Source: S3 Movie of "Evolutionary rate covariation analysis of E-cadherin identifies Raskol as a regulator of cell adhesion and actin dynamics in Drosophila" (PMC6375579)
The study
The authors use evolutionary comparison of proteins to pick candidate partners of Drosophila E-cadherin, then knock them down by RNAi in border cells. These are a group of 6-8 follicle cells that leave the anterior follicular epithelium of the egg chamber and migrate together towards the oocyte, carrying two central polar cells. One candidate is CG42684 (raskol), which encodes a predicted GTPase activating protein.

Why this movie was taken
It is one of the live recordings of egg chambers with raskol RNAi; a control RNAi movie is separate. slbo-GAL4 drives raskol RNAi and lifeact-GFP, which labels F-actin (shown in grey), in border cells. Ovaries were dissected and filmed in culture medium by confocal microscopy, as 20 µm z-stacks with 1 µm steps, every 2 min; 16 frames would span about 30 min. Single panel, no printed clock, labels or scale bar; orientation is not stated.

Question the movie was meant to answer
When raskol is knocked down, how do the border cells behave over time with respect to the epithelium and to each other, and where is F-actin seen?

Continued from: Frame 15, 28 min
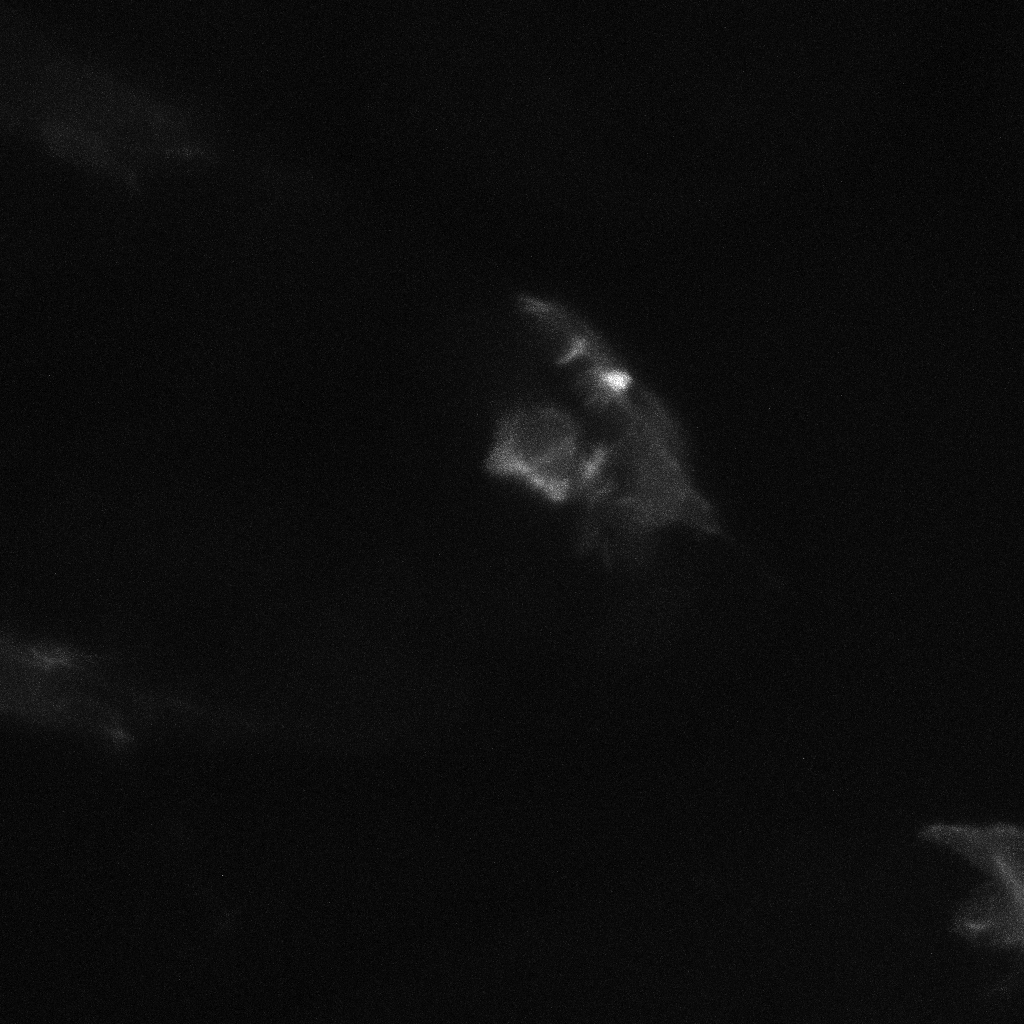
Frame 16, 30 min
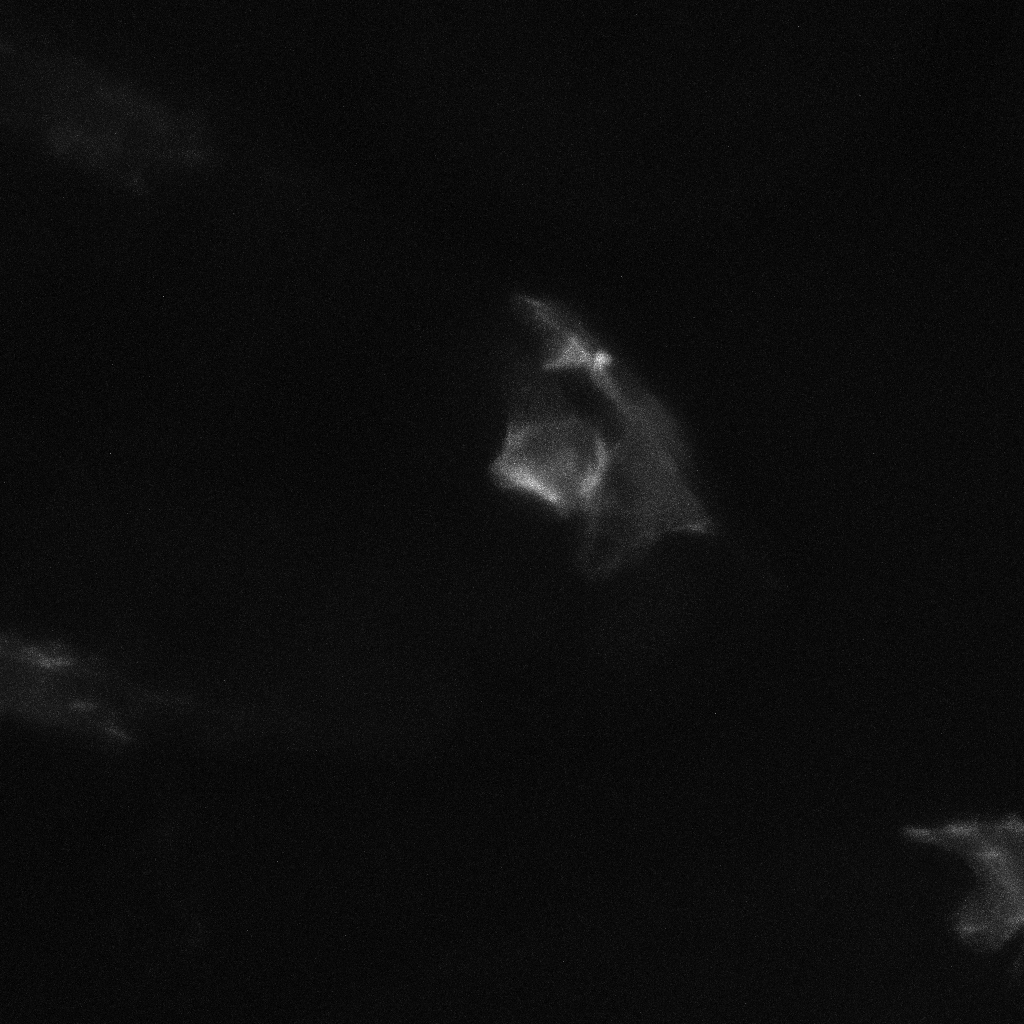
The border cells end the recording still against the anterior epithelium, with their front level and no long protrusion toward the presumed oocyte side. The short bar behind the front cell at 28 min is now a curved F-actin band enclosing the group's rear, and the dark line between them has largely closed. This weakens my 28 min suggestion that the cells were loosening. The band could be cortical actin or a contact with neighbouring cells or the epithelium. With the bright lower flank and fainter front rim, F-actin now outlines much of the group's periphery, though tilt may have brought this into view.

The epithelial cells' intense focus shrinks and dims as a wedge of F-actin fills in beside it, consistent with a local contraction relaxing or folded actin turning.

Over 30 min the cells remodel actin continually but stay together without clearly detaching. That fits delayed delamination or a pre-migratory stage; this movie alone cannot assign it to raskol loss.

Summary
Border cells normally leave the anterior epithelium by combining Rac-driven, forward-biased actin protrusion with E-cadherin grip on nurse cells and on each other. Here the raskol-RNAi group stays beside the epithelium for 30 min. At 0 min a dim gap separates them, and F-actin forms a branched patch inside the group. From 0 to 16 min the group shifts by about half its own length toward the presumed oocyte side, but the epithelium shifts just as far, so this is mostly movement of the chamber's anterior end. F-actin compacts at 4 min, reopens as a branched line by 8 min and forms a V at 12 min, probably along cell contacts or cortex. From 16 min dim signal intermittently bridges the gap, and at 24 min strands frame dark compartments there. By 30 min F-actin lines the lower flank and curves around the rear, while the front remains level without a long protrusion. The epithelial cells also rearrange F-actin, with intense foci at 20 and 28 min. From about 22 min the nurse-cell nuclei farther back fade and another appears beside the epithelium, so the chamber is probably turning in depth, and late changes in actin pattern need caution.

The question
The movie answers partly. The labelled group stays beside the epithelium without net migration relative to it (0, 8, 16, 24 and 30 min), and its rear appears to touch or overlap it from 16 min. No border cell is clearly seen leaving the group; the labelled cell lost from the epithelial edge by 2 min could not be followed. F-actin lies at probable internal contacts early, then along the flank and rear (24 and 30 min), with no sustained leading protrusion. Projection and tilt leave true attachment and cell number uncertain. Incomplete or delayed detachment fits, but so does a normal pre-migratory stage: wild-type clusters jiggle in place for the last 30 min before delaminating, though they almost always carry a front extension [PMC9519887]. The oocyte, whose length would give the stage, is out of view. The study's control movie cannot settle this, because its cluster is already mid-migration, moving forward with short front protrusions. The other raskol-RNAi movies differ: one cluster has detached, carries several protrusions in different directions and advances at least as far across the field as the control, while another barely moves and has a single labelled cell between it and the epithelium. Attribution therefore needs stage-matched controls and more chambers.

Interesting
1. F-actin moves from a central patch (0 min) to the flank and a curved rear band (30 min). This could be a supracellular cable, one of two sites of Rac1 activity in border cells besides protrusions [PMC9556596], and Raskol might help set the balance between them. Confidence is low, because tilt could expose different surfaces. Image lifeact with E-cadherin and a Rac sensor in 3D, in control and RNAi chambers.

2. The anterior epithelial cells show a process ending in two strands at 16 min, then actin foci near its base, in nearly the same place, at 20 and 28 min. This could be stretching cells contracting in pulses. Confidence is low to moderate, since folds seen edge-on would look similar. Film myosin II with a membrane marker at shorter intervals.

3. The anterior end and the follicle cells near the presumed oocyte shift toward each other, most clearly by 16 min, while the nurse-cell nucleus nearest the pole moves sideways and a neighbouring egg chamber slides into view. The chamber may be pushed or turned by its neighbours as they settle in culture. Muscle-sheath twitching fits less well: ovariole sheaths contract about 12 times a minute with circular fibres [PMC1526757], whereas this shift runs one way for 16 min, although a sustained contraction is not excluded. I am fairly sure of the movement, not its cause. Label nuclei and sheath, and image a deeper stack with neighbouring chambers removed.

